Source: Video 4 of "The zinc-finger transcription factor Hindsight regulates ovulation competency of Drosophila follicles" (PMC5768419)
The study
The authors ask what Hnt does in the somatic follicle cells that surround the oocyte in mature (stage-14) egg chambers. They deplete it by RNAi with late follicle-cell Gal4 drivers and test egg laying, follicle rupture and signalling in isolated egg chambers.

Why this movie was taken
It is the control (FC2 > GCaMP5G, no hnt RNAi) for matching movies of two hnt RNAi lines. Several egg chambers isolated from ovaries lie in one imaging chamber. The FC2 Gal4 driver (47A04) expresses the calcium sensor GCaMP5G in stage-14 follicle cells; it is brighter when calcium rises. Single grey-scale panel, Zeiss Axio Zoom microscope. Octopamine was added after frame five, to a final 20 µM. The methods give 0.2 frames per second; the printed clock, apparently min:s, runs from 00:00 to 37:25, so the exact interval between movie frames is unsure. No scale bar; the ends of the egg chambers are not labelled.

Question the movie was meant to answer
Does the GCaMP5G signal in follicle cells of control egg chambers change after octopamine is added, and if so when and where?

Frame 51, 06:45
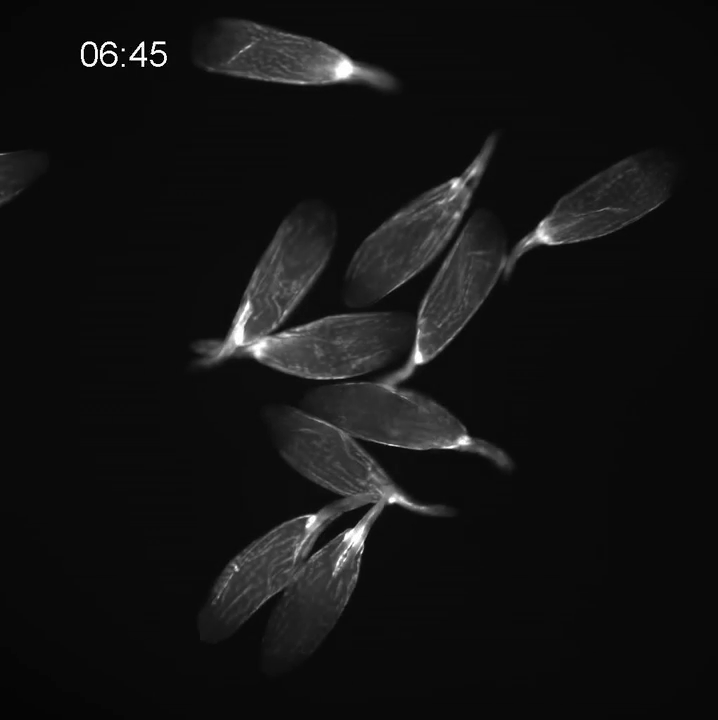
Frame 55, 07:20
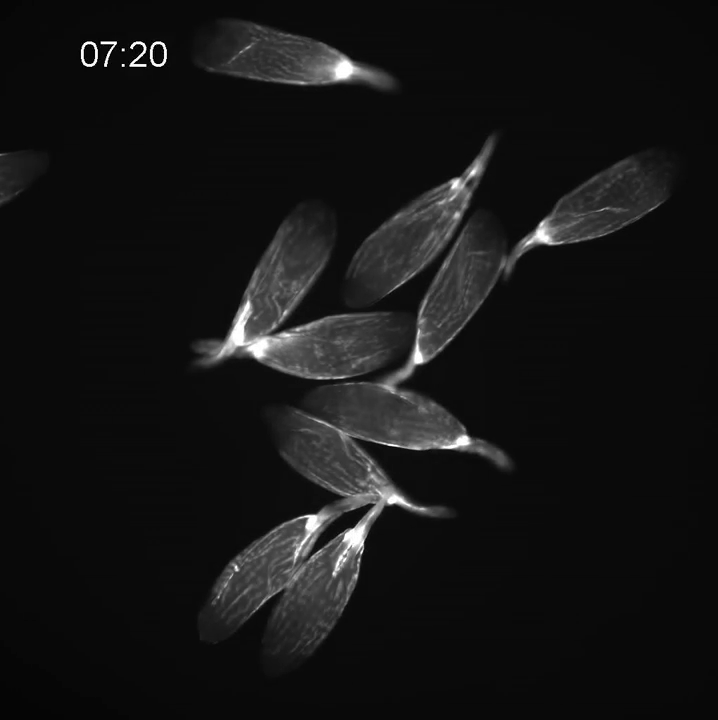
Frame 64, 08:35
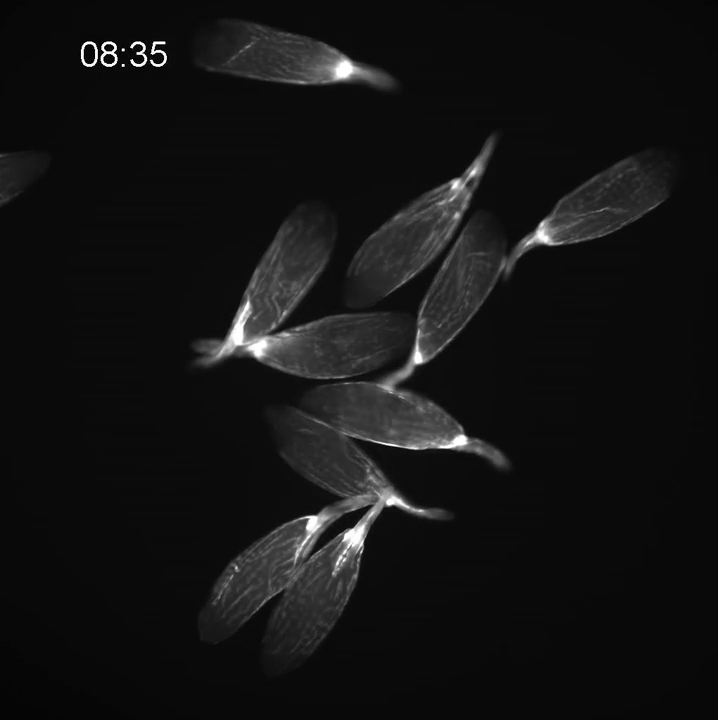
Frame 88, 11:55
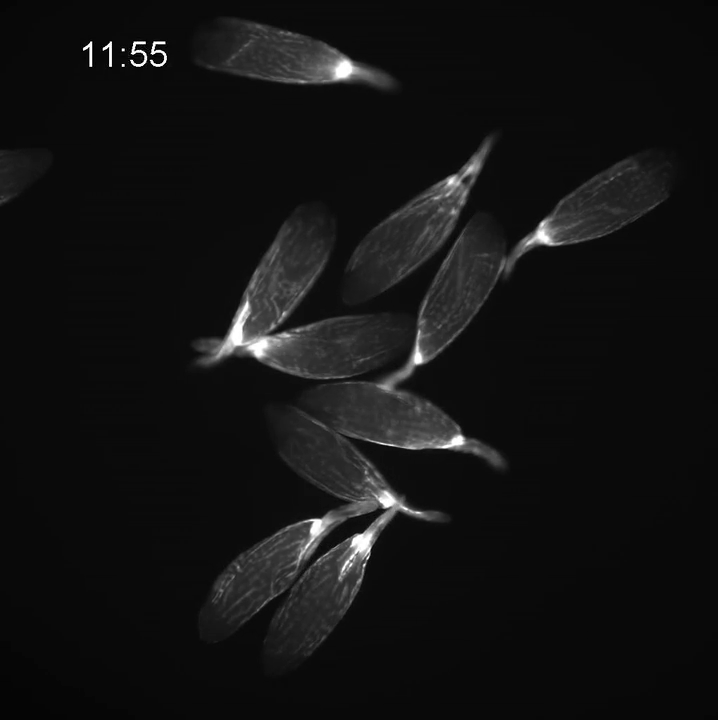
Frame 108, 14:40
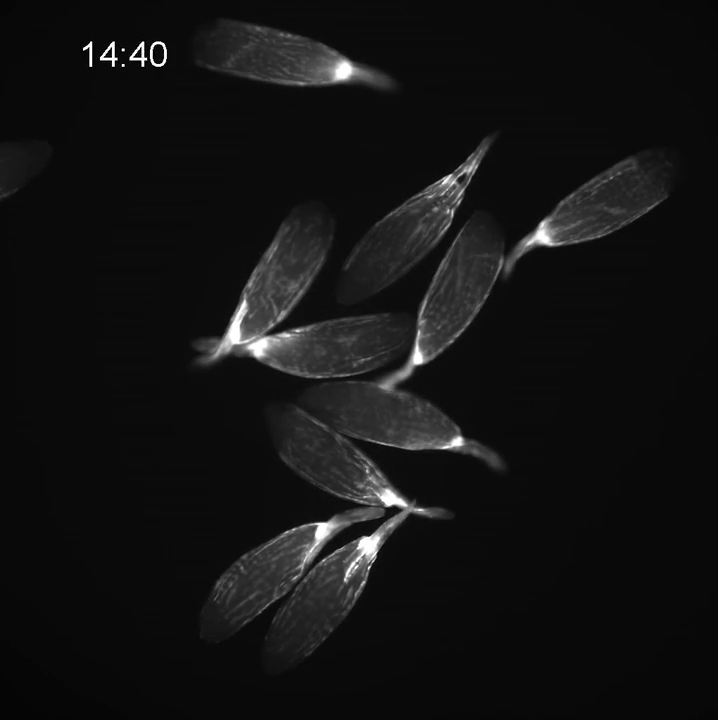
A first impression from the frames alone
Separate follicles share a slow, damped calcium rhythm after octopamine. The frames show GCaMP5G falling and rising together in chambers that do not all touch: highs near 07:20, 10:15 and 13:30-15:00, lows near 08:40 and 12:30, with shrinking swings. The top, upper central and smooth-bodied chambers largely lack the later swings, which argues against lamp drift alone. Cells that started a minute or more apart would not be expected to oscillate in phase unless they have the same period and a common reset, or a shared signal in the bath such as a released transmitter, temperature or flow. The background mentions no rhythm. Which cause applies is inference.

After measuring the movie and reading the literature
Separate fly follicles dim together after octopamine
After octopamine is added, six of ten fly follicles in one dish dip in calcium signal twice at nearly the same moments, although they had started to brighten up to 75 seconds apart; why they agree is untested.

What could not be tested comes first: there is no second control octopamine movie, and nothing about the bath was recorded, so neither repeatability nor cause is established.

Octopamine tells the cells around a mature fly egg to release it, through a rise in calcium. Here the rise begins about five minutes after the drug and reaches the chambers over more than a minute. In 6 of 10 chambers the signal then falls and recovers twice, with lows near frames 65 and 91-95, about 8:45 and 12:20-12:45. One more shows the first dip only; the other three lack at least a clear second dip.

The dips belong to the cells. Background and most stalks stay nearly steady, and the smooth-bodied chamber between the two deepest dippers hardly dips. Summed light falls too, and two strong dippers do not move. Contrast does fall in places, so a small focus part remains possible.

The timing is informative but mixed. In the six dipping chambers the second fall spans about 10 s, against about 75 s for onset, whatever smoothing or region size I used. Clock alignment gives r=0.79, onset alignment 0.59. Against a single global trigger, the first fall spans 22-46 s and runs partly opposite to onset, and recoveries spread over 40-65 s without a consistent order. These six were chosen because they dip, so the statistics are optimistic; over eight chambers the same test gave 0.47 against 0.27.

I favour, at about even odds, a shared influence in the dish such as flow or temperature, acting through each follicle's sensitivity. The main rival is a cycle inside the cells. Control follicles given ionomycin also show two shared peaks with a similar 25-27 frame spacing, more in phase than random shifts allow. Neither hnt RNAi octopamine movie shows the dips, but those chambers barely respond, so this says little about Hnt.

The paper already plots the averaged bumps in Figure 6-figure supplement 1H, and the ionomycin pair in panel D, apparently without comment. An earlier study with the same sensor describes the rise, peaking about six and a half minutes in. Oscillations within one fly organ are known. What is left as new is chamber-by-chamber timing in one dish: six separate follicles dipping by the clock. 'Rhythm' overstates two dips. Single chambers under steady flow, with staggered octopamine and logged temperature, would decide between cue and clock.

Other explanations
1. Intrinsic damped calcium oscillators of equal period, started or reset together: about 35%. For: similar spacing and shared phase in control Video 1, none in 4 RNAi movies, onset-aligned r above chance. Against: clock alignment fits better than onset, and second falls are nearly simultaneous. 
2. Released signal spreading by diffusion: about 5%. Against: ~10 s second fall over several hundred pixels without a gradient; with a follicle ~0.5 mm long (established; no scale bar) that is ~1 mm, too fast for diffusion (inference). 
3. Lamp, exposure or display: about 3%. Against: steady background and most stalks, a spared central chamber. For: second fall is very synchronous. 
4. Focus or motion: about 7% as main cause. For: contrast drops, some chambers slide after frame 88. Against: summed light dips too; two strong dippers move <1 px.

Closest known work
Nearest: PMC5768419, the source (opened): same bumps in an averaged trace, uncommented. Left as new: per-chamber counts and the timing by clock against onset. 
PMC4608792 (opened by keyword): same sensor and driver; calcium rises around 6 min after octopamine, maximum about 6:30; passages found mention no dips or synchrony. 
PMC8285897 (opened by keyword): GCaMP6f after 20 uM octopamine, wells of 15 follicles read once per 60 s; single follicles not resolved. 
PMC9450890 (opened by keyword): calcium oscillations and waves within fly gut ex vivo, not alignment between separate organs. 
PMC4980486 (abstract only): slow waves within wing discs. 
PMC6065002, PMC7755606, PMC8331238 (opened by keyword): no follicle-cell rhythm in passages found.

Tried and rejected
Lamp, exposure, saturation, pure defocus, duplicates, timing purely by own onset, diffusion. Mean r of 0.74 over ten chambers dropped: common rise and decay inflate it. Likewise r of 0.62 and 0.80 in RNAi ionomycin Videos 2 and 3 (frames 56-115) reflects the common rise and shows why plain correlation is not proof; Videos 5 and 6 gave 0.01 and 0.37. My earlier claim that recovery follows the onset order is narrowed: weaker in the six, with inconsistent direction. Lags at the search limit discarded. Seven searches on flies and octopamine or egg-chamber calcium found no shared dips between follicles, among open-access titles and abstracts.

